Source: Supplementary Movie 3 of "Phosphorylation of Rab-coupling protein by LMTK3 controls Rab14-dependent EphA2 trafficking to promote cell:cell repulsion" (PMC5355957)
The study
The authors ask how receptors on cancer cells are moved through endosomes, and whether this matters for cells repelling one another, scattering and spreading as tumours. They study EphA2, a receptor tyrosine kinase of the Eph family, and Rab-coupling protein (RCP), an effector of Rab GTPases that act in endosomal trafficking. Hepatocyte growth factor (HGF) is the stimulus they use to make cells migrate and scatter.

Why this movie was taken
It is the unstimulated condition (label: -HGF), to be compared with a separate movie of cells given HGF. Human H1299 lung cancer cells were transfected with GFP-tagged EphA2 (green) and mCherry-tagged RCP (red), plated on glass-bottomed dishes and filmed live by confocal microscopy 24 h later. Single panel, both colours merged; overlap would look yellow. The caption gives 2 s between frames over 2 min, but the methods give 6 s; the file has 20 frames, which fits 6 s better, so the interval is uncertain. No clock or scale bar is visible.

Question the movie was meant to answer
Without HGF, where in the cell are EphA2 and RCP, how do they move, and how far do they overlap?

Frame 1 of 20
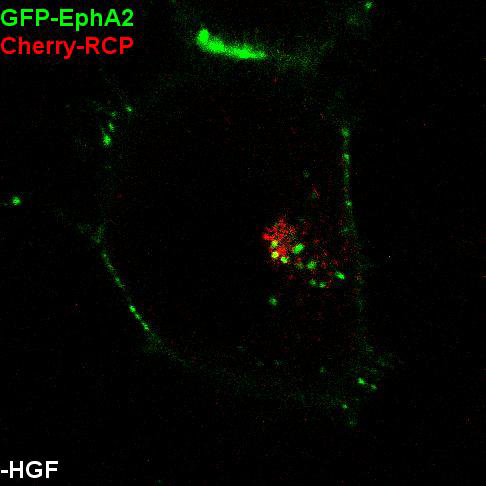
This H1299 cell holds EphA2 both at its surface and in internal vesicles without a scatter signal. At the plasma membrane EphA2 can bind ephrins on neighbouring cells. In other work, receptor without ligand cycles through the Rab11-positive recycling endosome near the centrosome, while ephrin-bound receptor is diverted to late endosomes and degraded (PMC4560775). RCP is known to bind Rab11-family GTPases on recycling endosomes and help return cargo to the surface (PMC5739595). The movie asks how much of the EphA2 traffic passes through RCP compartments when HGF is absent.

At this moment the two proteins are largely apart. EphA2 outlines the cell margin thinly, with puncta along it that could be receptor clusters, small membrane folds or endocytic sites. A much denser EphA2 band lies where the rim of a neighbouring EphA2-positive cell meets this one, probably a cell contact, although overlapping membrane or high expression next door could also produce it. RCP gathers in one compact cluster deep in the cytoplasm, probably the perinuclear recycling compartment, with faint specks reaching toward the nearest edge. Around ten EphA2 vesicles lie in and beside this cluster and out toward that edge. Only two or three, at the cluster's border, clearly coincide with RCP; most carry little detectable RCP. A single frame cannot show which way any vesicle is travelling.

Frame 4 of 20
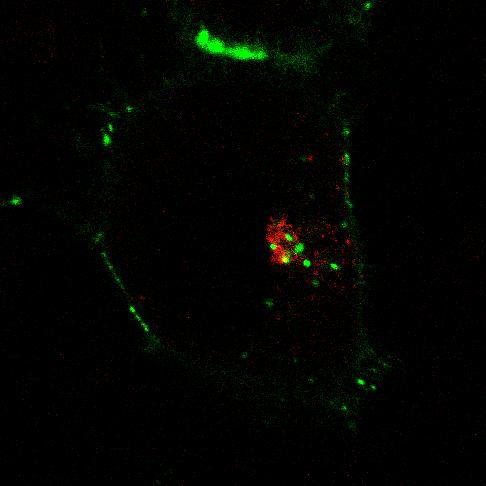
The cell keeps rearranging its internal EphA2 vesicles while its surface EphA2 stays put, as expected if endosomes are moved by motors and the receptor clusters at the margin are anchored or slow to turn over. Over this interval, probably 6 to 18 s, the margin puncta and the dense EphA2 band hold their positions, so they are not endocytic pits that formed and pinched off in this time.

The RCP compartment also stays in place, while EphA2 vesicles shuffle at its border. Two that were separate at its lower edge have come together into one RCP-positive spot, by fusion or by overlapping. Another has appeared within the cluster, perhaps split from the large neighbouring vesicle or moved into focus; it has little RCP of its own. Vesicles toward the near edge have shifted or faded without a shared direction. Overlap therefore remains limited to the cluster, with no visible EphA2 stream out to the surface.

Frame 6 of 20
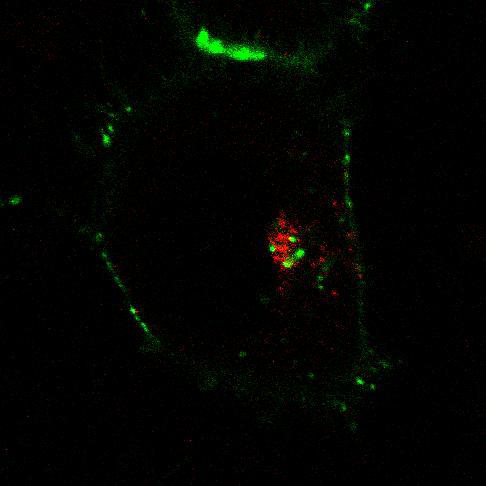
The EphA2 endosomes around the RCP compartment seem to be gathering at its lower edge, probably by short motor-driven steps followed by tethering. In one step the bright vesicle just outside the cluster disappeared and an EphA2 bridge filled the gap between the RCP-positive spot and its larger neighbour. The bridge carries little RCP, like the vesicle that vanished, so the simplest reading is that the outer vesicle moved inward and docked or fused, although it may have left the focal plane or moved outward. By the next step the bridge had narrowed, but the two still touched. Two other EphA2 vesicles hold their places on the cluster, suggesting that they are held there.

Between the cluster and the near edge, bright EphA2 vesicles have given way to a dim pair, and RCP appears as separate specks, mostly without detectable EphA2. These specks may be recycling carriers with other cargo; in other work RCP also traffics integrins and growth factor receptors (PMC5739595). Surface EphA2 is unchanged, so without HGF any RCP contact still stays mainly at the central compartment.

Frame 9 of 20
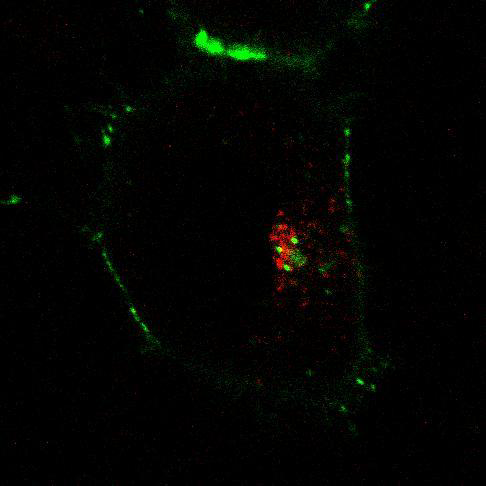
The EphA2 endosomes touch and part again beside the RCP compartment, so their contact was brief and did not produce a lasting merged endosome. The large vesicle and its lower neighbour first joined into a short bar, then separated, which fits transient tethering or fusion followed by fission. This weakens the earlier idea that EphA2 vesicles were gathering there. After parting, the large vesicle carried a small RCP-positive end, perhaps a sorting subdomain or just an RCP structure lying over it.

By the last step, the large vesicle has given way to a dim, spread patch while its neighbours remain sharp. It probably moved out of the focal plane, though it could have broken into tubules or smaller carriers. A vesicle at the cluster's far side has drifted slowly inward and now partly overlaps RCP. Scattered RCP specks still mostly lack EphA2, and surface EphA2 holds its pattern, so this local activity brings no visible flow of receptor to the membrane.

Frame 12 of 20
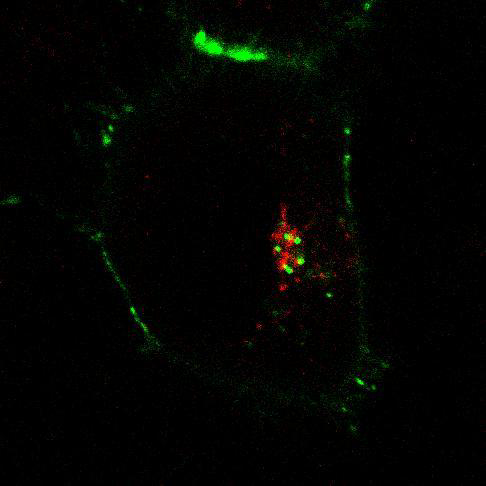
The EphA2 endosomes keep moving independently of RCP near the cell edge, while more of them sit at or on the central RCP compartment. A bright, RCP-poor EphA2 vesicle appeared just inside the lower margin, shifted along that margin by about a seventh of the cell's width in one frame step, and was gone by the next. If it is the same vesicle, that run suggests motor transport along the cytoskeleton. Its brief visit does not show endocytosis or delivery to the surface, since it could have left the focal plane. Another RCP-poor vesicle, between the cluster and the near edge, moved little over the same steps.

At the cluster, the dim patch became a sharp vesicle again in the same place, now with clear RCP, so the large vesicle probably did leave focus and return rather than break up. A further EphA2 vesicle now sits beside the upper one, over RCP but not enriched in it. A narrow RCP strand with little EphA2 now reaches away from the compartment's top. A separate RCP speck lay there before the strand became continuous, so it may be a recycling tubule or specks that lined up. Just inside the near margin, a small EphA2 spot now coincides with an RCP speck, a contact outside the cluster. Surface EphA2 keeps its pattern.

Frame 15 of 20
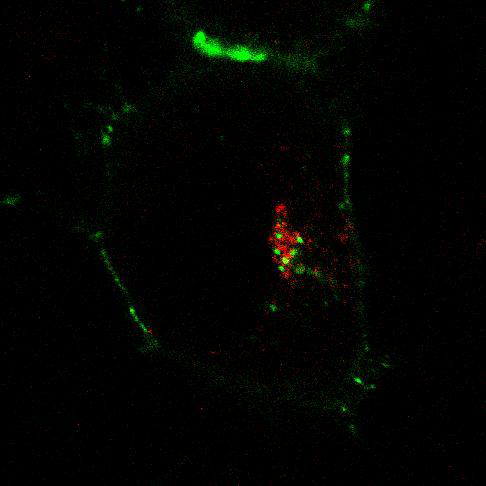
Some EphA2 endosomes are settled at the RCP compartment while others rearrange beside them. Three on its flanks stay almost in place, so they are probably tethered there or confined by the crowded membranes. They border RCP without being enriched in it, which suggests neighbouring compartments more than a shared membrane. Meanwhile a new EphA2 vesicle appeared within the cluster, and one at the lower edge stepped inward and now overlaps RCP clearly. The large vesicle carried RCP with its EphA2 until the last step, when both blurred.

On the side facing the near edge, a short EphA2 rod appeared just outside the cluster, then dimmed. It now forms a faint trail reaching the blurred vesicle. This could be a recycling tubule drawn from that vesicle, or simply membranes sliding out of focus; RCP marks only its outer part. The RCP strand at the top parted near its base, rejoined, and now ends in a bright tip, so no carrier has visibly left. An EphA2 vesicle came back below the cluster, near where one had faded earlier, and stayed almost still; it probably returned to focus. Just inside the near margin, the small EphA2 spot shed its RCP and slid along the membrane, never merging with it visibly. Surface EphA2 otherwise remains unchanged.

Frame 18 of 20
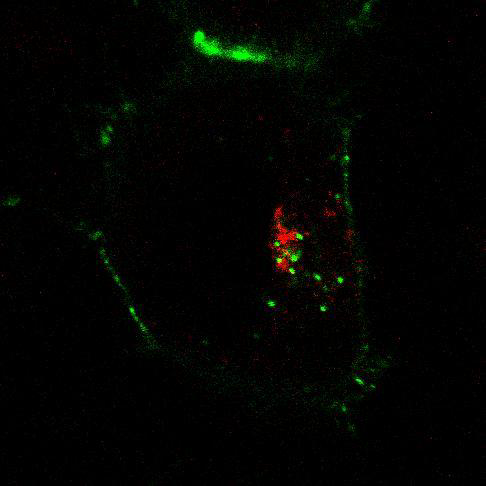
The cell's EphA2 traffic has spread out between the RCP compartment and the near edge. Within one frame step the faint trail gave way to separate EphA2 vesicles, including a bright one most of the way to the edge, while the blurred vesicle at its inner end faded. That would fit a tubule breaking into carriers, but vesicles entering focus would look similar. The outer vesicle then shifted by about its own width and stopped short of the membrane, so there is no visible delivery. It and its neighbours carry little detectable RCP.

Inside the cluster, the overlapping EphA2 vesicle seems to have slid to the lower border, where its RCP signal has roughly halved since the overlap began without quite disappearing. Another vesicle at the cluster's lower side gained RCP in the last step, so contacts change from vesicle to vesicle. The RCP strand thinned at its base and filled in again, still attached. Just inside the near margin, the small EphA2 spot keeps sliding along the membrane and has passed a surface punctum that stays fixed. It came from farther along, so it is not budding from that punctum; it is more likely a vesicle carried along the cortex than a membrane fold. The rest of the surface pattern holds.

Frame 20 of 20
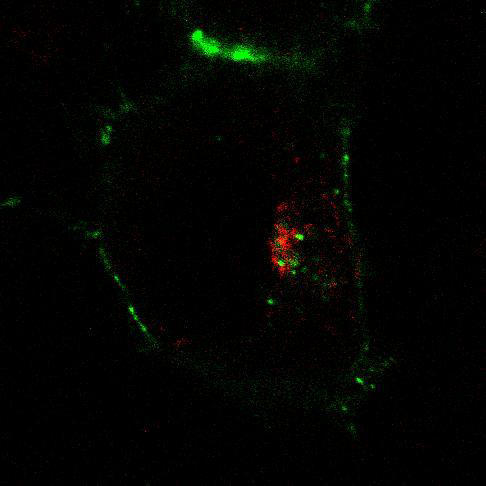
The EphA2 endosomes meet RCP only briefly, even in the heart of its compartment. In one step a bright EphA2 spot coincided with the densest RCP, the clearest overlap in several frames, and by the next it had dispersed to faint signal. A vesicle at the cluster's flank may have slid in and then left focus; transient fusion is also possible. A lower vesicle that overlapped RCP no longer stands out from its surroundings, while the one on the upper side stays put and mostly distinct.

The outermost vesicle moved back toward the cluster by about its own width and was gone a step later, and its neighbours dimmed, without new signal at the membrane. This gives no support to outward carriers and makes passage through the focal plane more likely. The RCP strand has thinned at its base again, leaving its tip as a nearly separate patch; earlier gaps closed, so scission is uncertain. The small EphA2 spot continues along the inside of the near margin without visible fusion.

Across the movie, this unstimulated cell keeps its surface EphA2 largely stable and its RCP contacts mostly central and short-lived, from one frame to about four. In other cells, unliganded EphA2 exchanges between recycling endosomes and the surface over minutes (PMC4560775), so a slow flow could go unseen here. Whether HGF changes that needs the companion movie.

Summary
This unstimulated H1299 cell keeps a largely stable surface pool of EphA2 while EphA2 vesicles move around a central RCP compartment, probably the perinuclear recycling endosome. In other work, RCP binds Rab11-family GTPases and helps return cargo to the surface (PMC5739595), and EphA2 without ligand cycles through Rab11 endosomes over minutes (PMC4560775). Times assume 6 s per frame (about 114 s in total); at 2 s per frame they would be a third as long.

At the start, EphA2 outlined the margin and formed a dense band at a probable cell contact, and both patterns largely held throughout. By about 24 s (frame 5), an RCP-poor EphA2 bridge joined two vesicles at the RCP cluster's lower edge, and they had parted by about 42 s. Around 60 s, one RCP-poor vesicle apparently made a fast run near the margin. An RCP strand was continuous by 66 s (frame 12). From then to the end, a small EphA2 spot slid along the inside of the near margin by about a ninth of the cell's width. EphA2 vesicles appeared nearer the edge by 90 s (frame 16), then faded by 114 s without visible delivery. Movement through the focal plane could explain many appearances and losses.

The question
The movie answers partly. Without HGF, EphA2 lies at the margin, in the contact band and in vesicles, while RCP lies mainly in one central cluster with scattered specks toward the near edge (frames 1, 6, 20). EphA2 vesicles shift locally, with one probable fast run (frames 10–11) and one slow slide along the margin (frames 12–20); the RCP cluster stays put but changes shape. Overlap is limited: two or three vesicles at the cluster's border in frame 1, a large vesicle with RCP in frames 11–14, another from frame 15 that faded by frame 18, a small contact near the margin (frames 11–13), and brief central overlap in frame 19. About 45% of bright internal EphA2 lies over RCP-rich areas, little above the 39% found when the two signals are offset, so much of it reflects crowding. In the one HGF-treated cell of the companion movie, EphA2 is massed in the RCP compartment and about 90% lies over RCP, but its crowding is also greater (84% when offset) and the cells were not matched for expression. One cell and one optical plane cannot give typical overlap, movement between channel exposures could hide some, and two minutes is short for seeing net recycling.

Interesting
First, an RCP strand reaches from the compartment's top (frames 11–20). A separate RCP speck lay there beforehand (frames 9–10), and gaps at the strand's base in frames 13 and 16 closed again, so the gap in frame 20 need not be scission. It could be a recycling tubule carrying little EphA2, or specks lined up on one track. I am fairly sure of the strand, not of its nature. Faster volumetric imaging with labelled Rab11 and integrin or transferrin receptor would test this.

Second, EphA2 remains concentrated in the band at the probable contact (frames 1–20). Ephrin binding could hold receptor there, although overlapping membrane or a neighbour's high expression is possible. The persistence is clear, the cause is not. Photobleaching recovery, a membrane marker, phospho-EphA2 staining and ephrin blockade would separate these.

Third, several EphA2 vesicles sit on the flanks of the RCP cluster yet are not enriched in it (frames 12–16), while one or two neighbours are. The RCP-poor ones may be sorting or late endosomes gathered at the same microtubule hub. I am fairly sure of the arrangement, unsure of their identity. EEA1, Rab7 and Rab11 markers with super-resolution imaging, plus nocodazole, would test it.

